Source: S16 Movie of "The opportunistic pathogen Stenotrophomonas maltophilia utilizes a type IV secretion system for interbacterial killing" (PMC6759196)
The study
The authors mix the opportunistic pathogen S. maltophilia K279a with other bacterial species on agar, film the mixtures at single-cell level, and test what its chromosomal VirB/VirD4 type IV secretion system does in these encounters.

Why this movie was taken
It belongs to a set pairing S. maltophilia, wild-type or mutant, with different Gram-negative species. Here the S. maltophilia strain is ΔvirD4, which lacks VirD4, the ATPase coupling protein that recognises substrates and directs them to the secretion channel. Its partner is Salmonella Typhi expressing red fluorescent protein (red). S. maltophilia carries no red marker and appears dark in phase contrast. It is a single panel, phase contrast merged with red fluorescence, of cells pressed between an agar slab and a cover glass. Images were taken every 10 min; the printed clock (hours:minutes) runs from 00:00 to 03:00. Scale bar 5 µm.

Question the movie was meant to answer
What happens over time to red S. Typhi cells, in contact or not with S. maltophilia lacking VirD4, and to the S. maltophilia cells themselves?

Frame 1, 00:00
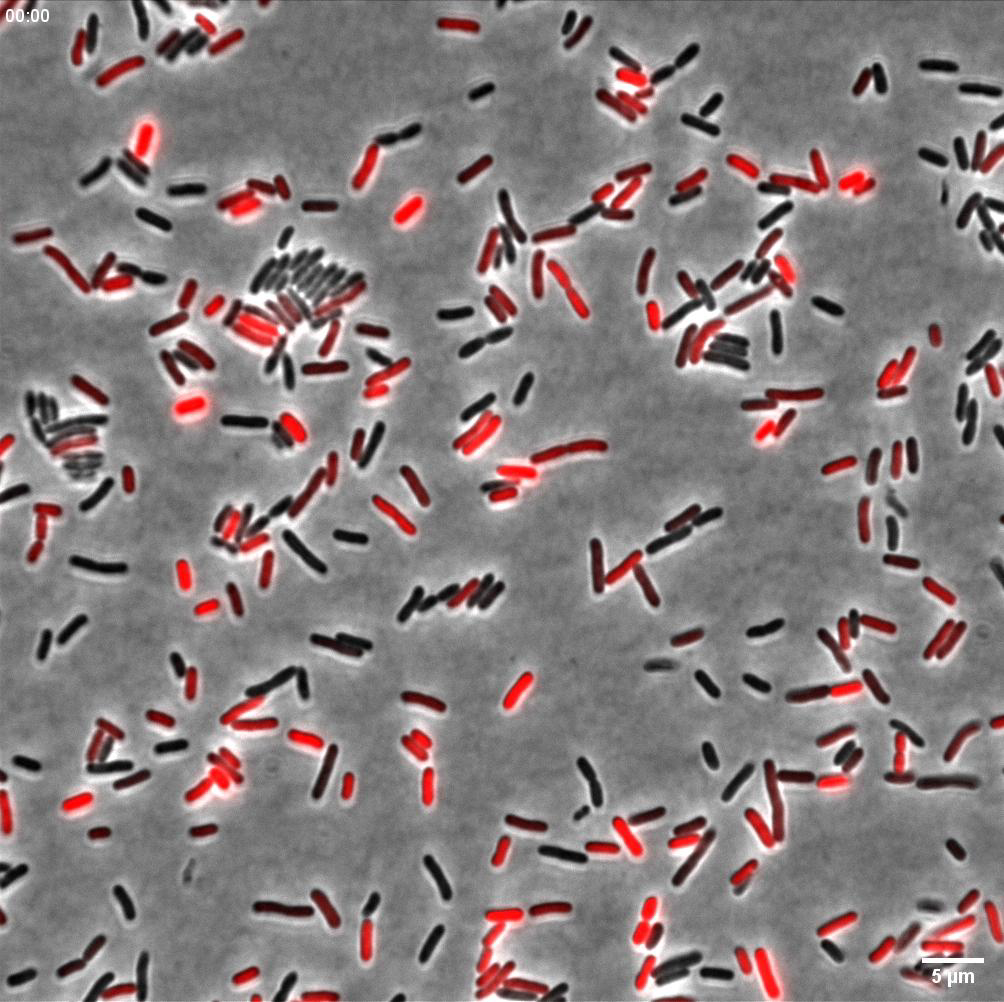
Two Gram-negative rods share an agar surface: RFP-expressing *Salmonella* Typhi and unmarked *S. maltophilia* ΔvirD4. In related Xanthomonadaceae, a VirB/VirD4 machine spans the envelope and injects antibacterial effectors, many predicted to attack the cell wall or membranes, into touching neighbours. Immunity proteins protect the producer, in *X. citri* mainly from its own effectors rather than from sister cells (PMC10933484). VirD4 binds those effectors and recruits them to the channel, so this mutant should make contact without delivering them.

The test is whether *S. Typhi* touching the mutant survive and divide like those lying apart. An intact cell keeps its cytoplasm, and so stays phase-dark and retains RFP; lysis would lose both.

At time zero the species are well mixed. Many *S. Typhi* lie flank to flank or pole to pole with *S. maltophilia*, notably around one packed raft of the mutant, while others sit alone and serve as internal controls. Nearly all rods of both species look dense and intact, and some are constricted at mid-cell, so division was probably under way. RFP varies widely between *S. Typhi* cells, probably through uneven expression, so dimness alone does not mean damage, and the faintest could be mistaken for *S. maltophilia*. A few pale, low-contrast rods may be dead, or tilted out of focus. One frame cannot show killing or growth.

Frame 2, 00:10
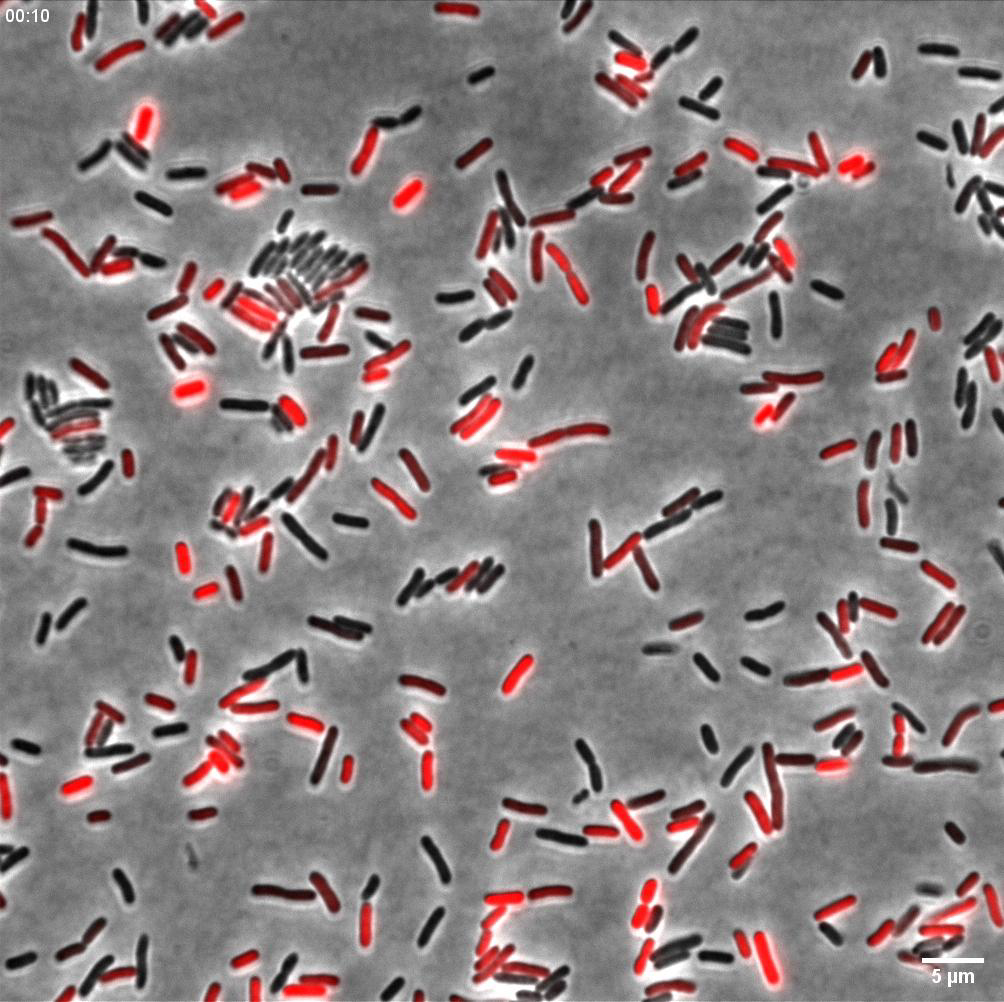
Both species stay intact through the first ten minutes, with growth at most slight. I see no *S. Typhi* cell lose its phase-dark cytoplasm or its RFP, whether it lies alone or is pressed against the mutant. The *S. Typhi* rods along the lower edge of the packed *S. maltophilia* raft, and the one sandwiched within another stack, keep their density, fluorescence and neighbours. The *S. maltophilia* cells also persist. The few pale rods were already pale at the start, so they are not new victims.

A few long or constricted rods may be slightly longer, but no clear new separation is visible. Ten minutes is probably only a fraction of a generation here, and cells may still be adapting to the agar. All cells shift together, which is drift rather than motility, so contacts are preserved. Survival so far fits absent effector delivery, but is too brief to exclude slower killing.

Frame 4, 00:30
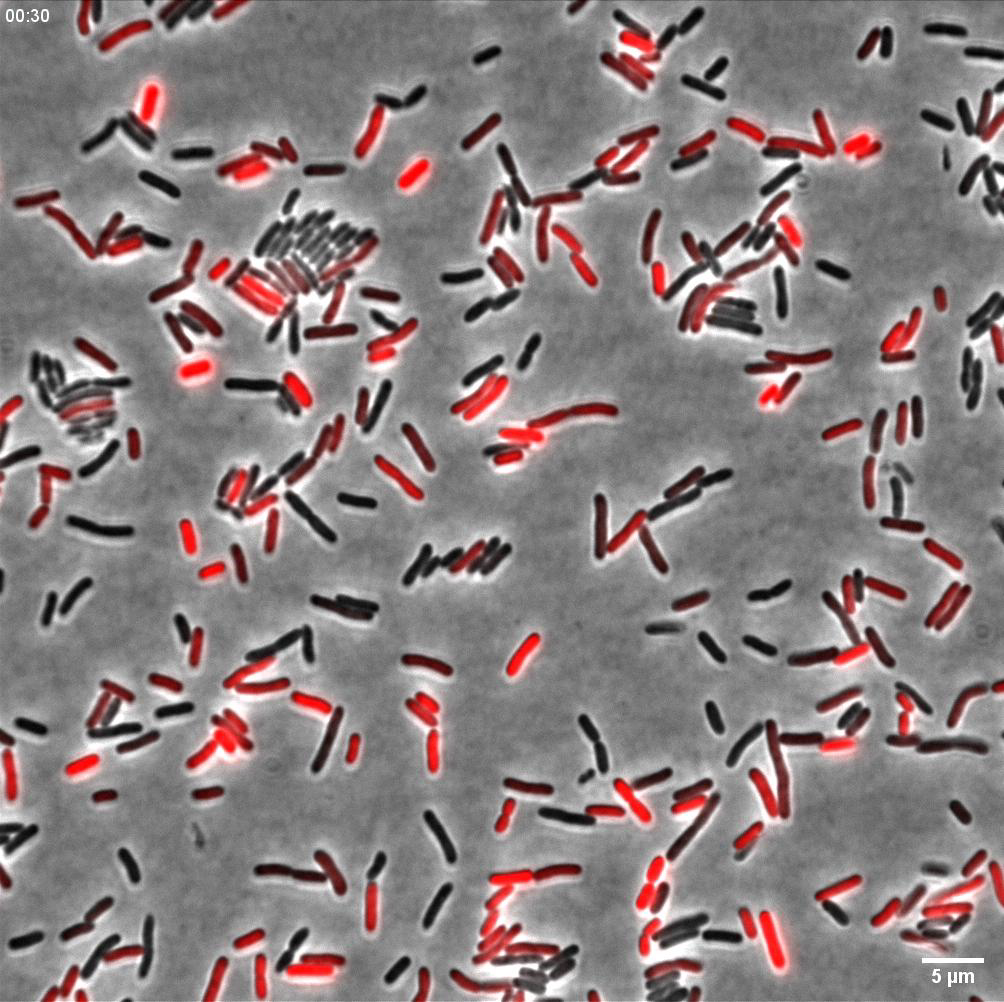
Both species are now growing, and at least two *S. Typhi* cells have finished dividing. Many rods are about a tenth longer than at 00:10, modest growth consistent with cells leaving a lag on the agar. A deeply constricted *S. Typhi* rod with no *S. maltophilia* against it has split into two daughters that now bend apart at the new poles. More telling, a long *S. Typhi* rod in a chain touching *S. maltophilia* has also divided, and its daughters have slid past neighbouring cells while staying dense and RFP-positive. Contact with the ΔvirD4 mutant therefore did not stop that cell from building a septum, which needs active wall synthesis and an intact envelope.

*S. maltophilia* also lengthens, and some rods pinch at mid-cell, so the mutant is alive and growing. I see no new loss of phase density or RFP, including in *S. Typhi* beside the raft or sandwiched in the stack. Without a wild-type comparison here, this fits blocked effector delivery but does not prove it.

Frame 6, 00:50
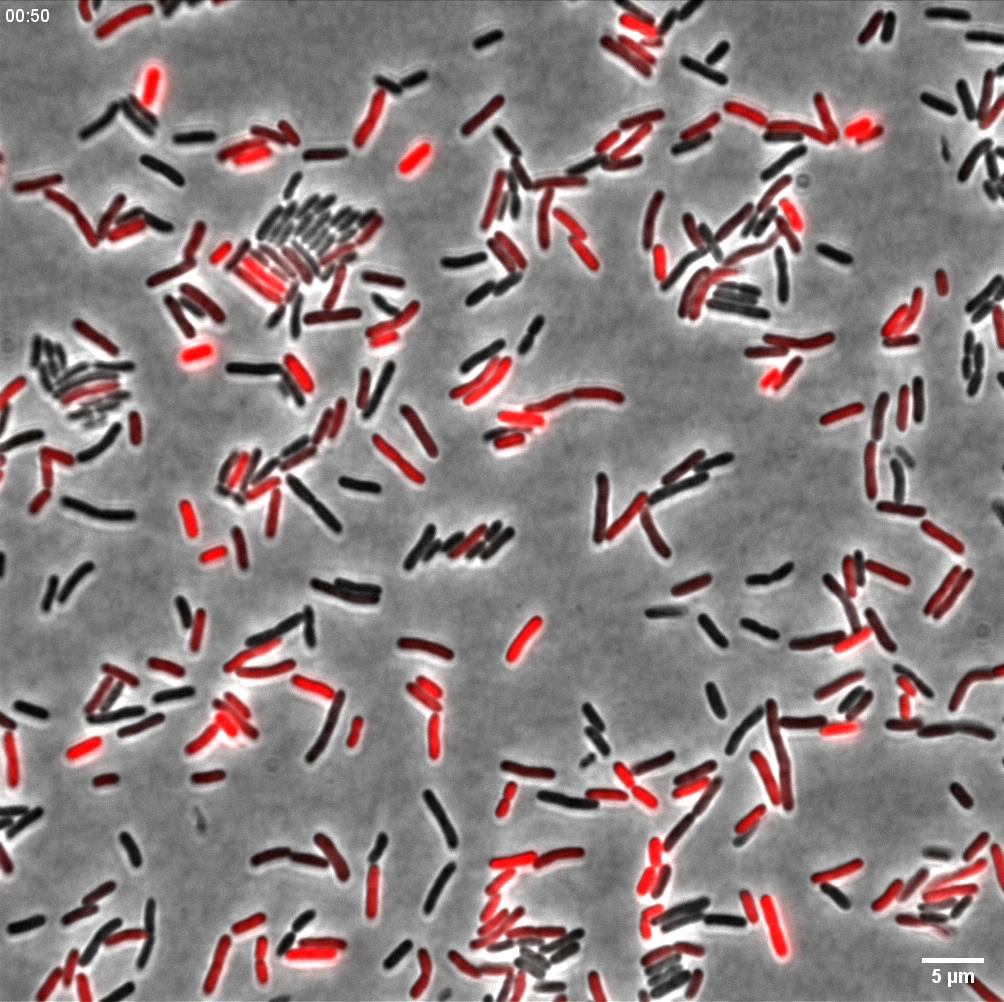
Both species keep growing and dividing, and contact with the ΔvirD4 mutant still costs *S. Typhi* nothing visible. An RFP-bright *S. Typhi* rod in a mixed cluster with unmarked rods close by has pinched through at mid-cell and now looks like two daughters, both dense and fluorescent. Another, lying apart from *S. maltophilia*, has a deeper waist. Near and far cells are therefore both progressing through division.

*S. maltophilia* is active too: one end-to-end pair has come apart, its daughters sliding partly alongside each other, and a long rod in a mixed cluster is clearly constricting. Losing VirD4 evidently does not stop the mutant from growing.

Elongation remains modest, roughly a tenth in many rods over twenty minutes, so growth is still slow. *S. Typhi* along the raft's edge and inside the stack, the most extensively contacted cells, stay phase-dark and keep RFP. After fifty minutes I see no new lysis, which weakens, but does not exclude, slower contact killing by another route.

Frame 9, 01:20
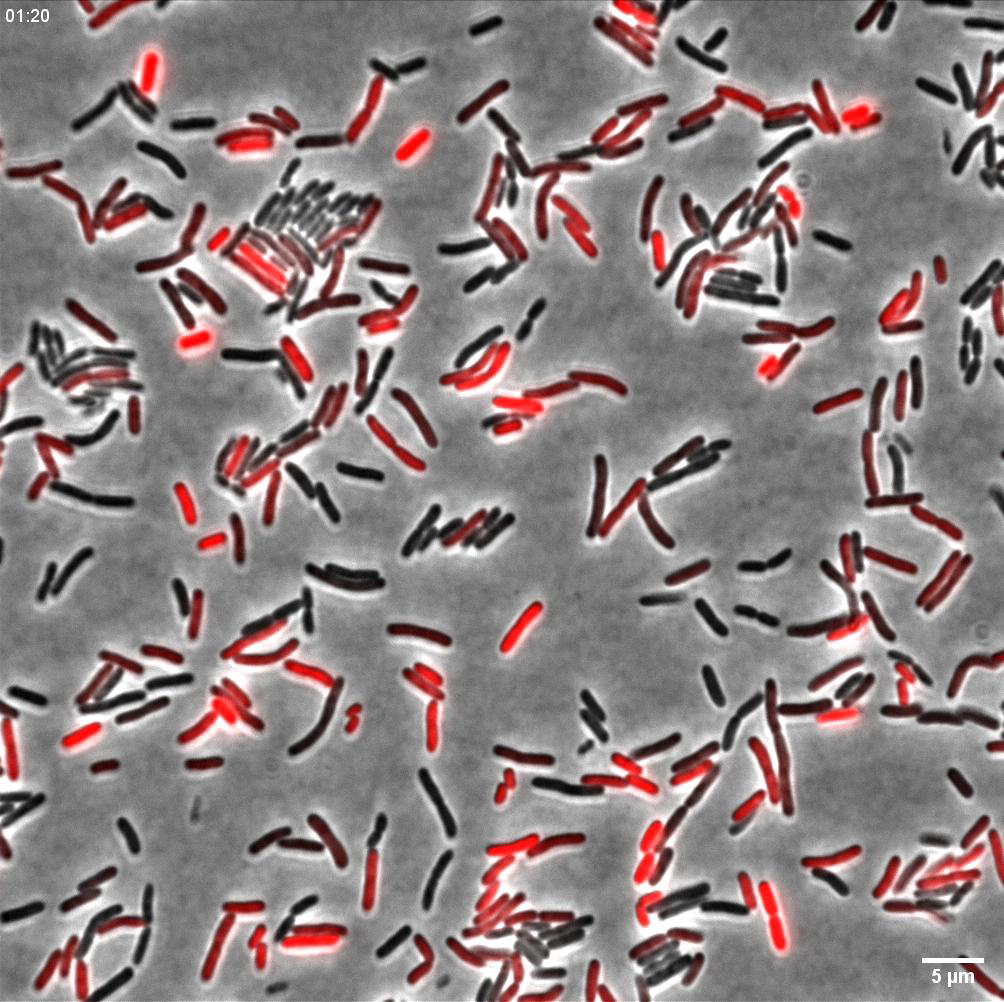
Septation is now finishing in both species, even at the closest contacts. The RFP-positive *S. Typhi* rod lying along the lower edge of the *S. maltophilia* raft is notched through at mid-length by 01:00, folds there by 01:10, and is two offset daughters by 01:20. It completed its septum with the mutant pressed along its flank. The *S. Typhi* cell enclosed in the stack has lengthened from about 4.4 to 5.2 µm since 00:50, and its RFP now dips slightly at mid-length, so it is growing and probably starting to pinch rather than arrested.

The mutant keeps pace: the long *S. maltophilia* rod I noted as constricting in a mixed cluster pinched deeper, then split between 01:10 and 01:20 into two dense daughters that sit offset. Its wall machinery therefore seems healthy.

A short RFP-bright *S. Typhi* rod lying apart from *S. maltophilia* narrowed and now appears as two tiny daughters. Many rods of both species are again roughly a tenth longer, so growth is steady but slow.

I see no new lysis. Growth and division under prolonged contact further support harmless touching when VirD4 is missing.

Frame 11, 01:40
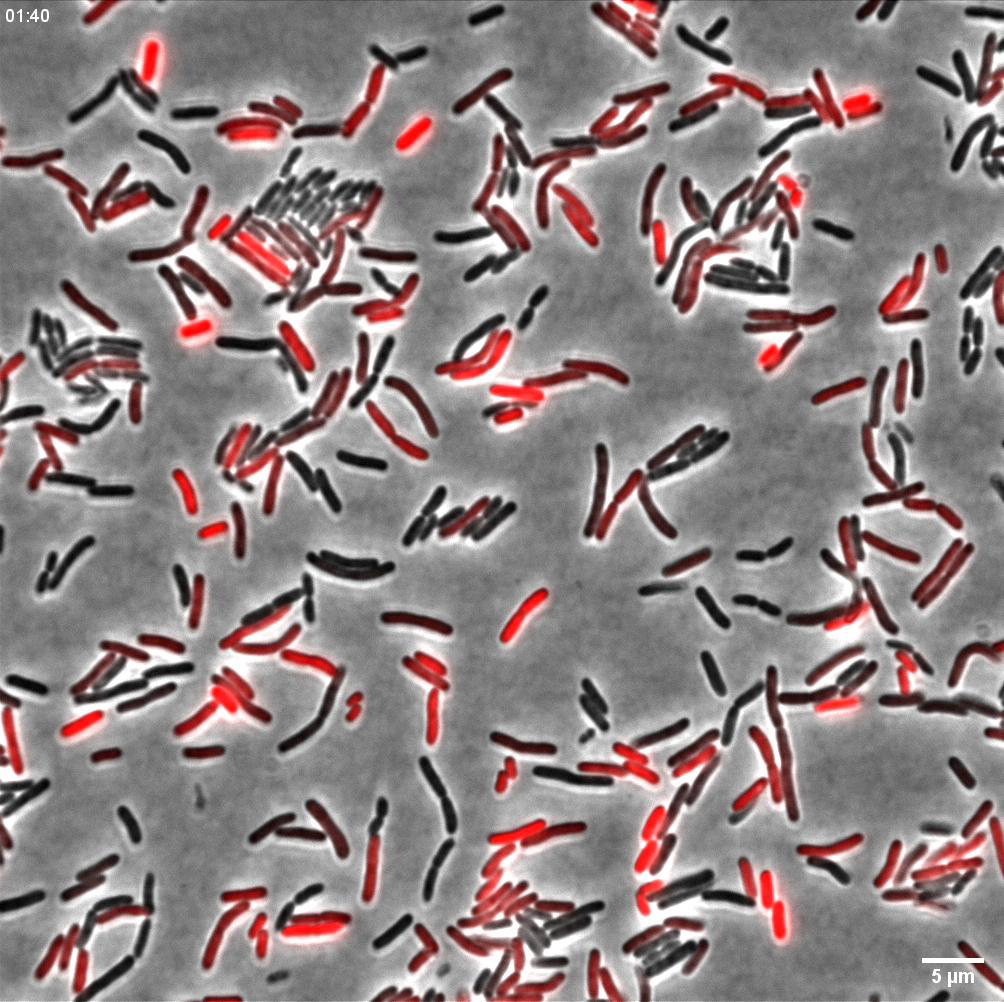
The most enclosed *S. Typhi* cell, sandwiched inside the *S. maltophilia* stack, has now divided. Its RFP fell at mid-length from about four-fifths of the flanking level at 01:20 to about two-thirds now, and a pale gap separates two dense, fluorescent halves, together about 5.9 µm long against 3.6 µm at the start. A cell flanked on both sides by the mutant thus grew and built a septum. The *S. maltophilia* rod beside it has separated at mid-cell too.

Division is as visible elsewhere. At the rim of a large mixed cluster, a strongly RFP-positive *S. Typhi* rod has pinched into two short halves hinged at a sharp angle, and another dim *S. Typhi* against the raft is deeply pinched. A bright rod, not visibly touching *S. maltophilia*, has deepened its waist and split, so near and far cells reach the same endpoint. A long *S. maltophilia* pair has come apart and its daughters are sliding past each other.

Some *S. Typhi* look slightly dimmer, including cells away from the mutant, but remain phase-dark. Dilution by growth is likelier than leakage. I see no new lysis after 100 minutes, which makes slow contact killing less likely, though other Gram-negative partners might respond differently.

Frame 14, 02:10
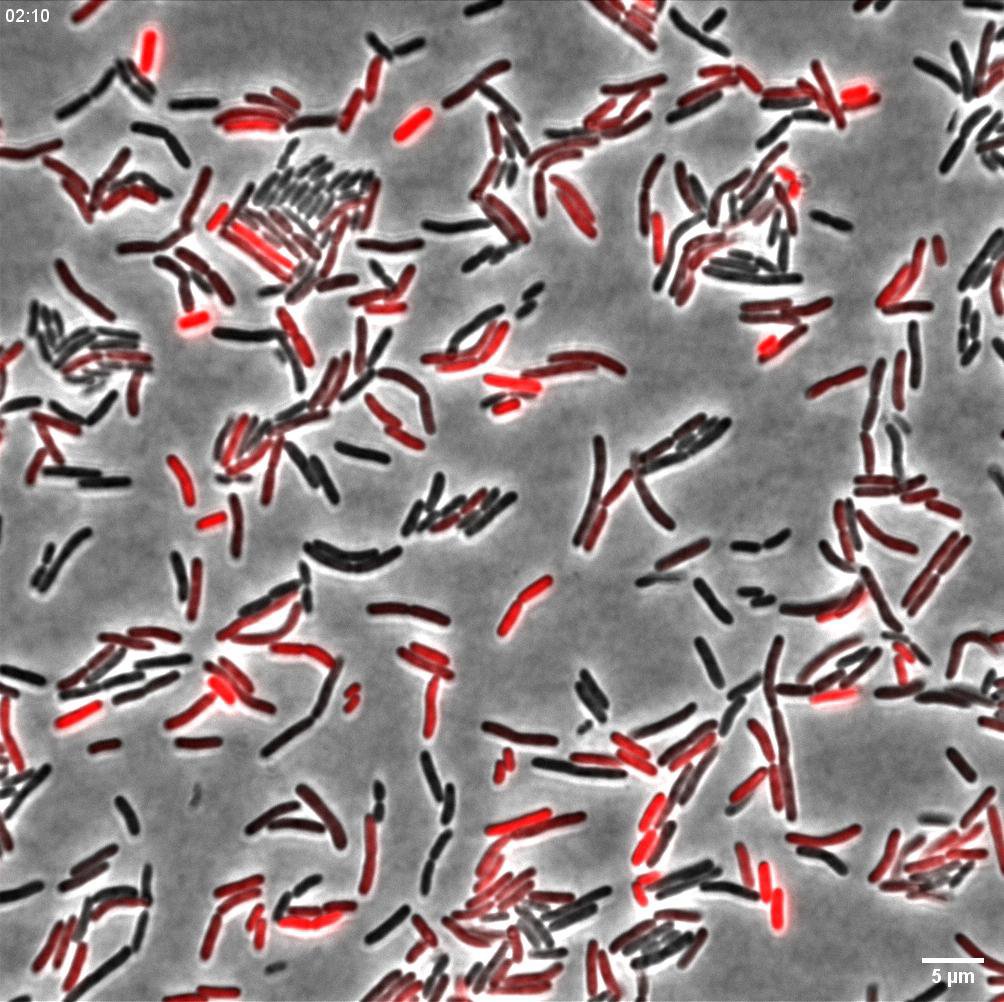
Daughter separation now dominates in both species, and the ΔvirD4 mutant still does no visible harm to *S. Typhi*. A deeply waisted *S. Typhi* rod with little contact with *S. maltophilia* split early in the interval, and its daughters then slid past each other. A solitary RFP-bright rod has kinked sharply at mid-cell, probably because its septum is complete and the new poles are hinging apart as both halves lengthen.

*S. maltophilia* does the same: a short end-to-end pair came apart and its daughters now lie nearly side by side, and a longer chain has broken into offset cells. Push from elongation against the agar's drag probably drives this sliding, since it follows separation and stays local.

Cells in the tightest contact progress as well. The dim *S. Typhi* rod that was pinched against the raft has parted into two daughters, and the two daughters of the enclosed cell lie end to end in the stack, still lengthening and RFP-positive. I see no new lysis after 130 minutes, so contact alone looks insufficient to kill here.

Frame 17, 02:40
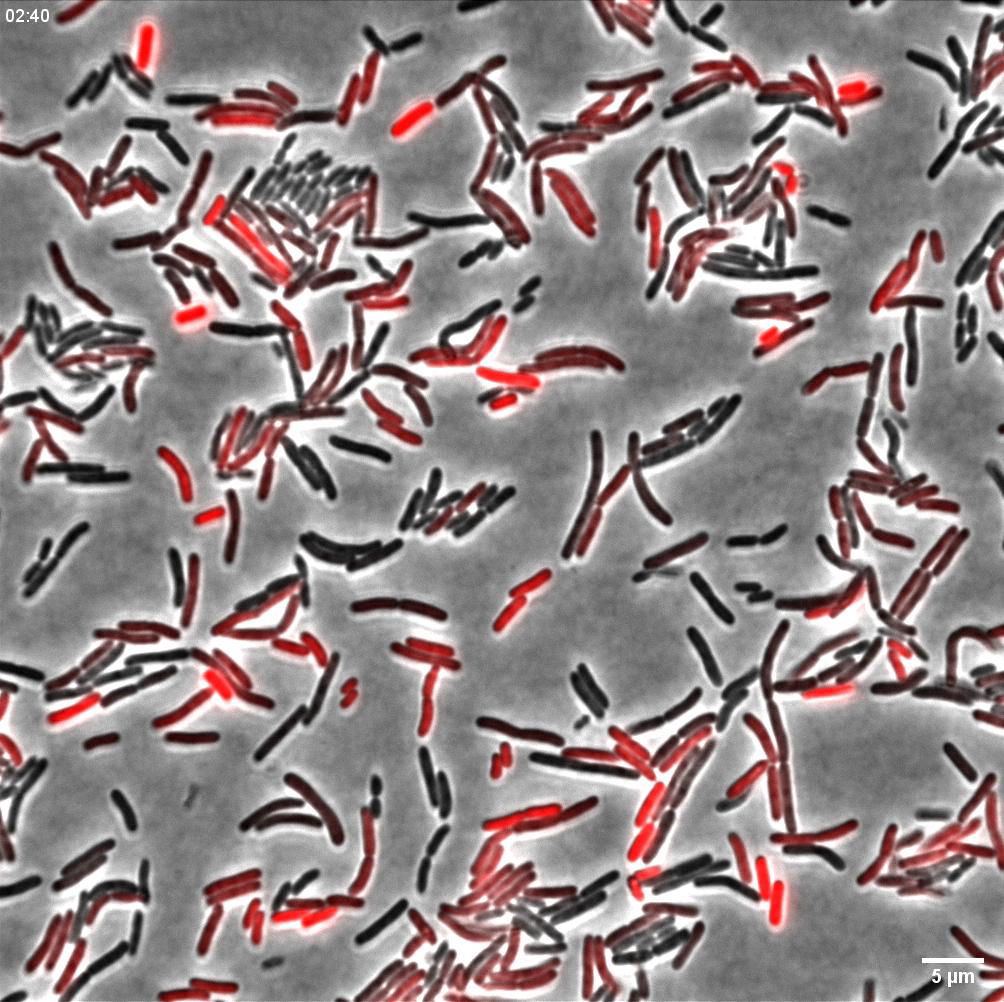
Both species keep dividing, and *S. Typhi* completes further divisions while touching or crowded beside the ΔvirD4 mutant. The solitary RFP-bright rod that had kinked has separated into two offset daughters, supporting the earlier reading that its septum was finished. More telling, a bent *S. Typhi* rod with one end in a mixed cluster split at its kink by 02:30, and another, abutting an unmarked rod, also parted. All these daughters stay dense and fluorescent.

*S. maltophilia* follows the same course: a kinked rod broke at its bend by 02:40, and the halves of a longer rod slid into an offset pair.

Inside the stack, the two daughters of the enclosed *S. Typhi* cell have come out of line and begin to slide past each other, so they are fully separate and still pushing. One more *S. Typhi* rod just below the raft split by 02:20, and cells there are shifting as neighbours elongate. I see no new lysis. Continued division is stronger evidence than survival that contact is harmless here, although attributing this to lost VirD4 still requires the wild-type comparison.

